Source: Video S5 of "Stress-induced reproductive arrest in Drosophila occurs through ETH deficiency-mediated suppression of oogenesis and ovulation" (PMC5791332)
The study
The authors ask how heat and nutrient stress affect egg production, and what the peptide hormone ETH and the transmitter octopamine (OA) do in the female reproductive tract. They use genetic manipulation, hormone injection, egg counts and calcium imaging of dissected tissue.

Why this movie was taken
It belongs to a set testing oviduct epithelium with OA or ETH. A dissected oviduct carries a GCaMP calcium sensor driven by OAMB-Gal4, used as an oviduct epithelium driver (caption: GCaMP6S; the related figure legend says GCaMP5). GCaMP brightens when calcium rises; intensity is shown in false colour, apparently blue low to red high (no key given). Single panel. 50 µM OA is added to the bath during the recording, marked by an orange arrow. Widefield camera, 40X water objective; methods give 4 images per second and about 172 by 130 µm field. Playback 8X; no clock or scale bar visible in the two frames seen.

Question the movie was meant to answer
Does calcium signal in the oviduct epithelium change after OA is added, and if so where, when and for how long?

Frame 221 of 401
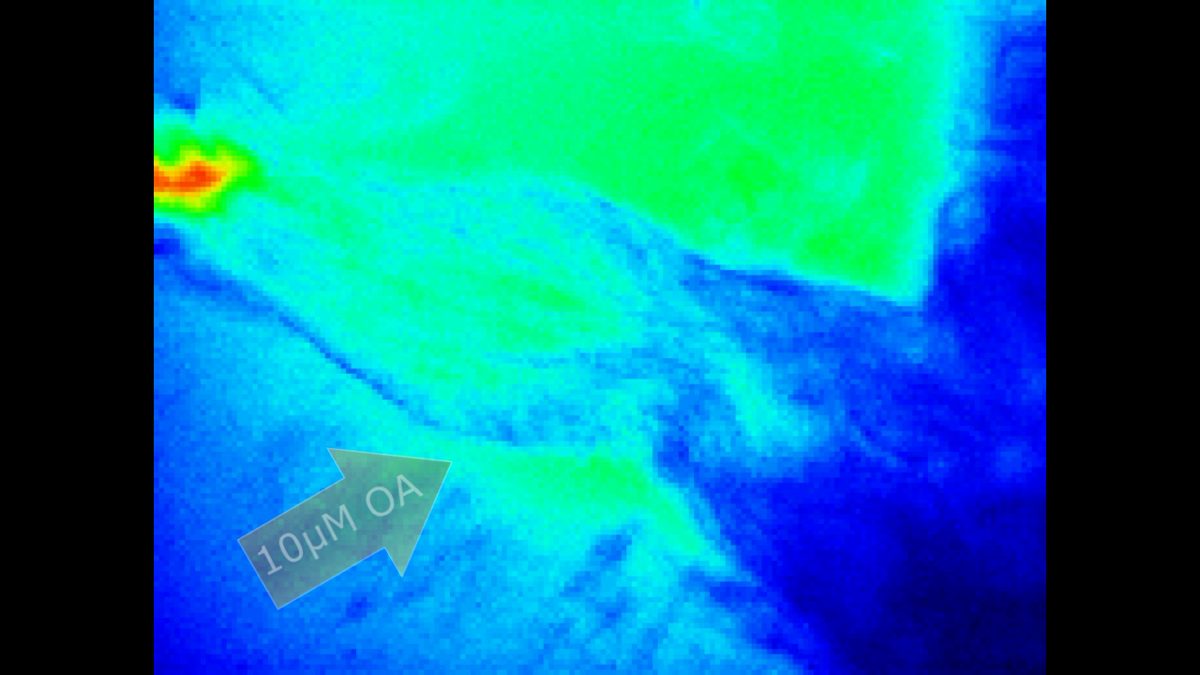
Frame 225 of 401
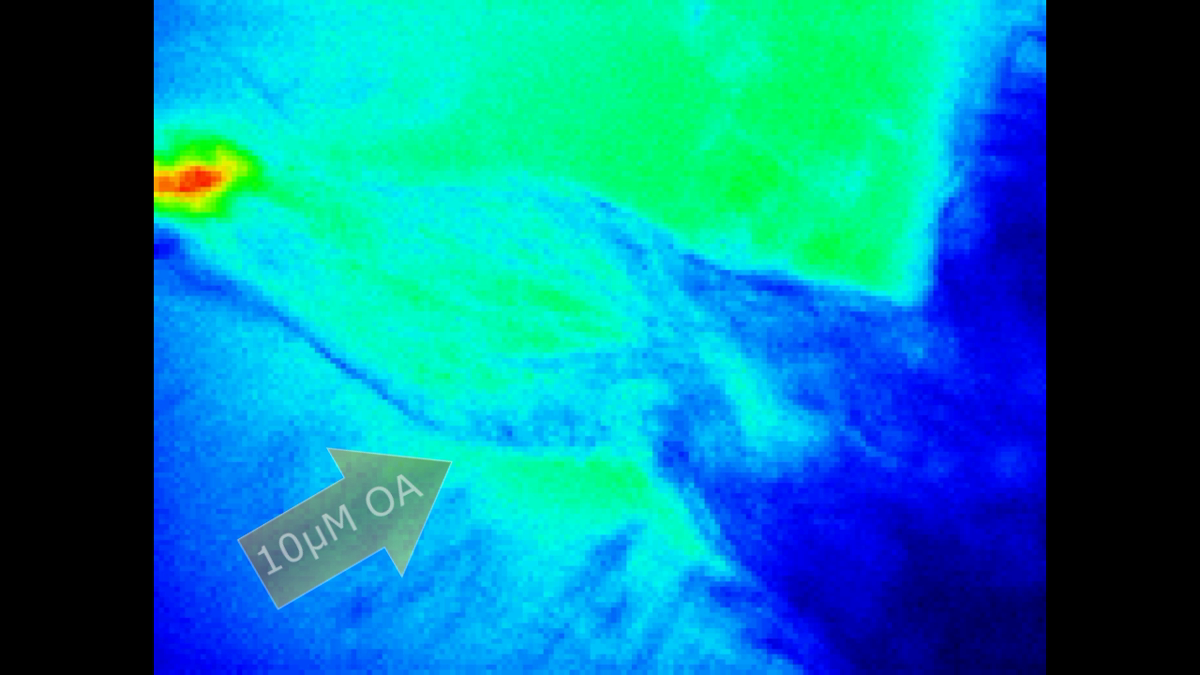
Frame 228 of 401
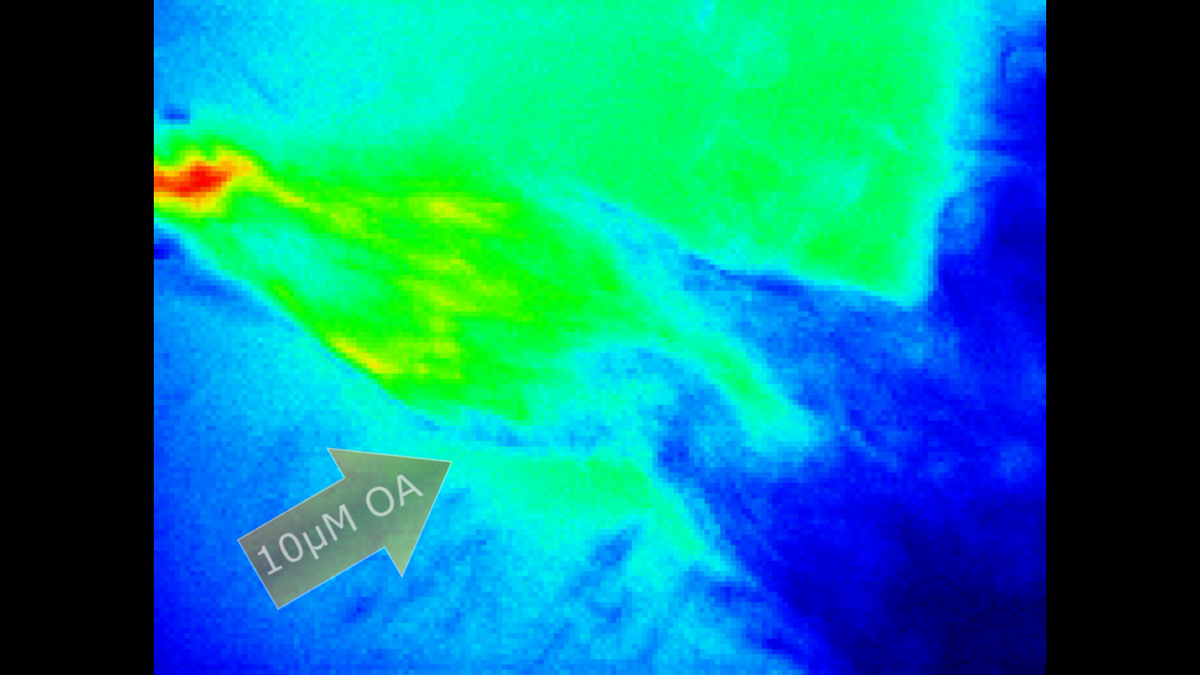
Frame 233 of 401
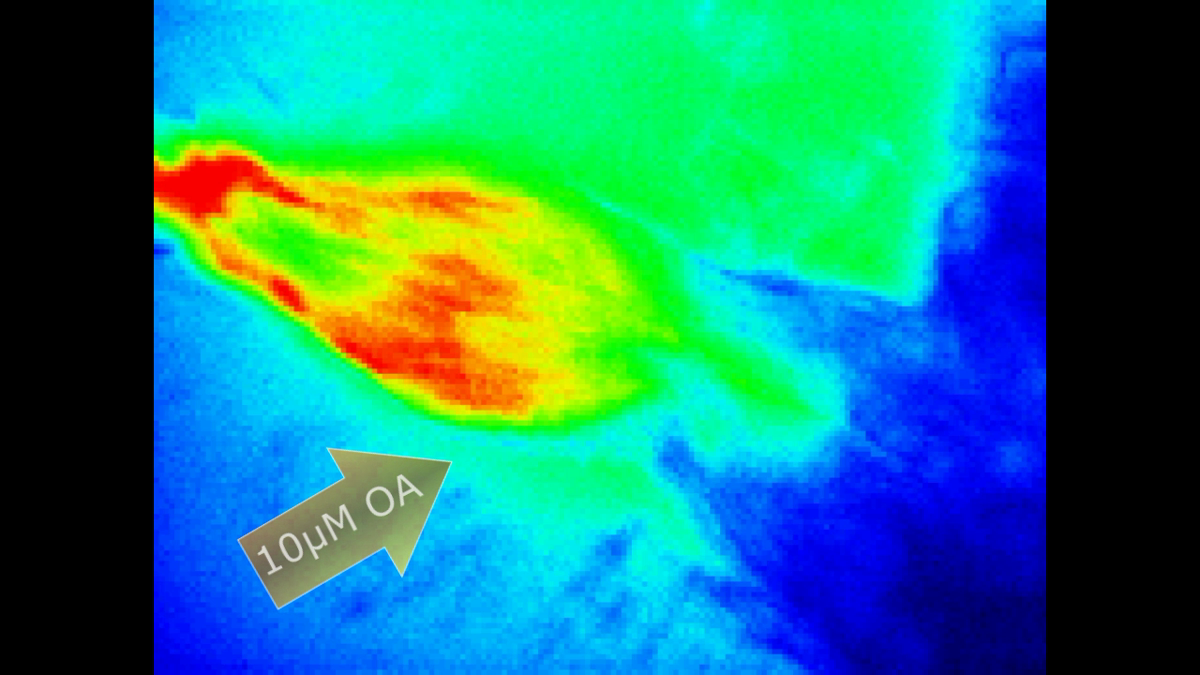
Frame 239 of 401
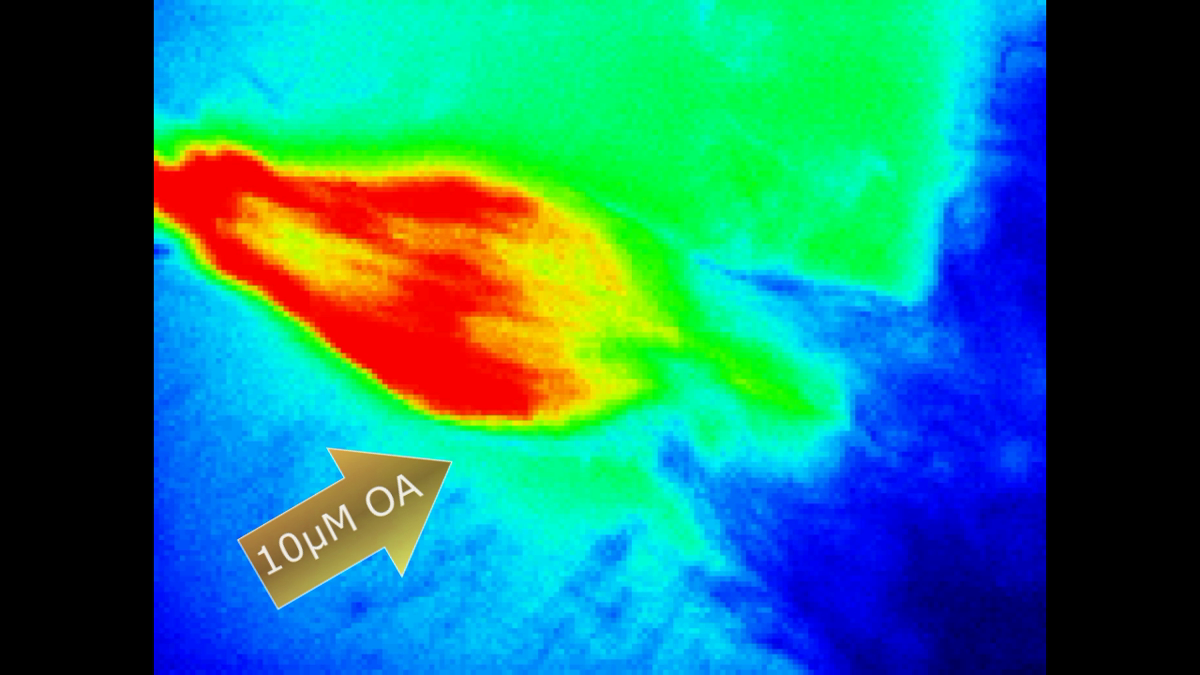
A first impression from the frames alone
Near-synchronous, two-step calcium onset that runs from the middle to both edges. Seen: the wall is at rest at frame 225. By frame 228 it is raised over most of its length, by 229 the free edge has a hot focus, and by 233 both edges and the middle are much brighter. The earlier notes, made with denser frames, record a middle-first order, a brief dip in the middle and a second surge. Established: IP3-based waves between epithelial cells are usually much slower than this spread over tens of micrometres, and bath drug normally arrives from the outside. A middle-first order with two steps therefore does not fit a simple diffusion front. Inference: near-parallel receptor activation with a threshold, electrical or gap-junction coupling, a first store-release phase followed by entry, or a fast contribution from muscle or nerve terminals. In widefield, 'middle' may only mean the surface nearest the objective, and a focus disturbance just before onset could fake the dip.

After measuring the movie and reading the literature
Octopamine lights the oviduct middle-first, in two steps
In the one recording available, octopamine made a dissected fly oviduct brighten first in a strip along its middle, then at both edges within about two frames, and then more strongly in the middle again about three frames later, after a small dip in part of the first strip.

What could not be tested comes first. In this paper's set there is one octopamine oviduct recording, no vehicle-only oviduct movie, no drug-arrival marker, no coupling block and no axial information. Everything below is 1 of 1 recordings.

The first reader was right about the pixels. The oviduct is at rest at frame 226. At 227 a strip along its middle, about 69 x 24 µm and a fifth of the tissue that will respond, brightens. At 228 the edges follow and 70% of the tissue is above threshold; by 229 it is 89%, and the arm has joined. Both edges end brighter than the middle, so a simultaneous rise would have made them cross first. Their lag is not a threshold illusion.

Between 228 and 229, 58% of first-lit pixels lose signal against 4% of the rest, while both edges climb. The dip is visible in raw red and no sideways shift reproduces it. It is small and local: 0.18 units in the middle box, none in the left and right middle boxes, 0.03 averaged over the strip. It also coincides with the start of a small egg movement and a 2% loss of contrast in nearby tissue, so axial movement may contribute. The second step is firmer: the middle jumps 0.80 between 231 and 232 while the lower edge moves 0.03. It is strongest in the middle, not confined to it.

The interpretation is weaker. The reader argued that the spread is too fast for ordinary epithelial waves. I measure roughly 16 µm per frame near the patch: 65 µm/s at the stated 4 Hz, 16 µm/s at one second per frame, and the clock could not be fixed. Wing-disc waves run at 15-18 µm/s, and at 36 µm/s or more in peripodial cells, so speed does not demand an electrical or neural cause. Beyond about 30 px, onset no longer follows distance, which speaks against a single travelling front. A stirred drop may reach the upper wall first; texture beside the neck is disturbed over 225-229. The treatment flash present in the three other opened movies is missing here, so latency is not trustworthy.

I favour near-parallel receptor activation with regional differences in onset, possibly helped by cell-to-cell spread. That is inference.

The paper already reports a rapid octopamine calcium wave and epithelial spread with ETH. Its plots show one smooth rise, and the tissue average here also hides the dip. The ETH oviduct movie spreads over tens of frames. What is left is a real, unplotted spatial detail of a known kind of event, seen once. The screen label reads 10 µM where the caption says 50 µM.

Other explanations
1) Pure drug-arrival pattern (about 20%): a stirred drop reaching the wall facing the objective first, then the sides. For: bath disturbance from about 220 and a local texture disturbance top left over 225-229, spanning the onset. Against: does not by itself give the dip and second step. Not tested: no drug-arrival marker.
2) Coupled regenerative wave with release then entry, as the sole explanation (about 10%). For: distance order near the patch; the authors call the epithelium a functional syncytium from Video S6; wing-disc waves need gap junctions, IP3R and SOCE. Against: order lost beyond 30 px. Not tested: no gap-junction block or calcium-free bath.
3) Focus, tilt or contraction shaping the dip (about 12% for the whole two-step pattern, higher for the dip alone). For: egg movement begins at 229, a 2% contrast fall in lower tissue coincides with the dip, and the patch-wide mean dip is only 0.03. Against: the dip is in the first-lit strip, edges rise in the same frame, a lateral shift does not reproduce it. Axial motion of the wall is not excluded.
4) Splice or dropped frames making the steps (about 3%). Two other movies show an 8-frame light flash at treatment and the fourth a 10-frame one; this one shows none, so frames may have been removed near 224-226. That would change the latency. A fall at 229 and unequal rises at 232 cannot come from one dropped frame.
5) Brightness-threshold illusion from thick edges: rejected; edges reach the higher final signal, so simultaneous onset would make them cross first.

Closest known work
Nearest: PMC5791332 (source, opened): same tissue and drug; reports a rapid OA calcium wave and epithelial spread with ETH. Left as new: the middle-first order, the local dip and the second step, in 1 recording.
PMC5317010 (opened): wing-disc epithelium, intercellular calcium waves at 15-18 µm/s and 36 µm/s or faster in peripodial cells, needing IP3R, SOCE and gap junctions. Same kind of event; different tissue and trigger. Its speeds overlap mine only if the frame interval is longer than the stated 0.25 s or the faster figure applies.
PMC4980486 (opened): slow wing-disc waves, 0.76 µm/s; much slower.
PMC2650798 (opened): OAMB acts in oviduct epithelium through CaMKII; no spatial calcium imaging in the passages returned.
PMC10917510 (opened): OA drives calcium transients in sperm storage organs; OAMB in oviduct epithelium, no OA receptor detected in reproductive tract muscle; no oviduct wave in the passages read.
PMC3650001 (opened): C. elegans spermatheca, IP3- and innexin-dependent propagating transients; different organ and stretch trigger.
PMC5256874 and PMC1526757: search results only, not opened. Deshpande et al. 2022 (oviduct work cited) did not come up in the search and was not read.

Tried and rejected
Colour-map artefact for the dip: rejected, raw red falls and recovers. Lateral motion for the dip: rejected by shift test; axial motion could not be tested. Repeated frames: none. Calibrating the clock: 4 Hz with about 30 frames per second playback would agree with '8X', but the container rate was not available. Contraction rates gave inconsistent values, very roughly 0.25-0.7 s per frame; response durations in Fig. 4b,e suggest about 1 s per frame or more. The range 0.25-1 s is kept and no speed is claimed. Field size is also uncertain, since only the 172 µm of the Methods was used. Registration of the 'left' box, and of the 'oviduct' box late in the rise, failed once brightness changed and was not used.

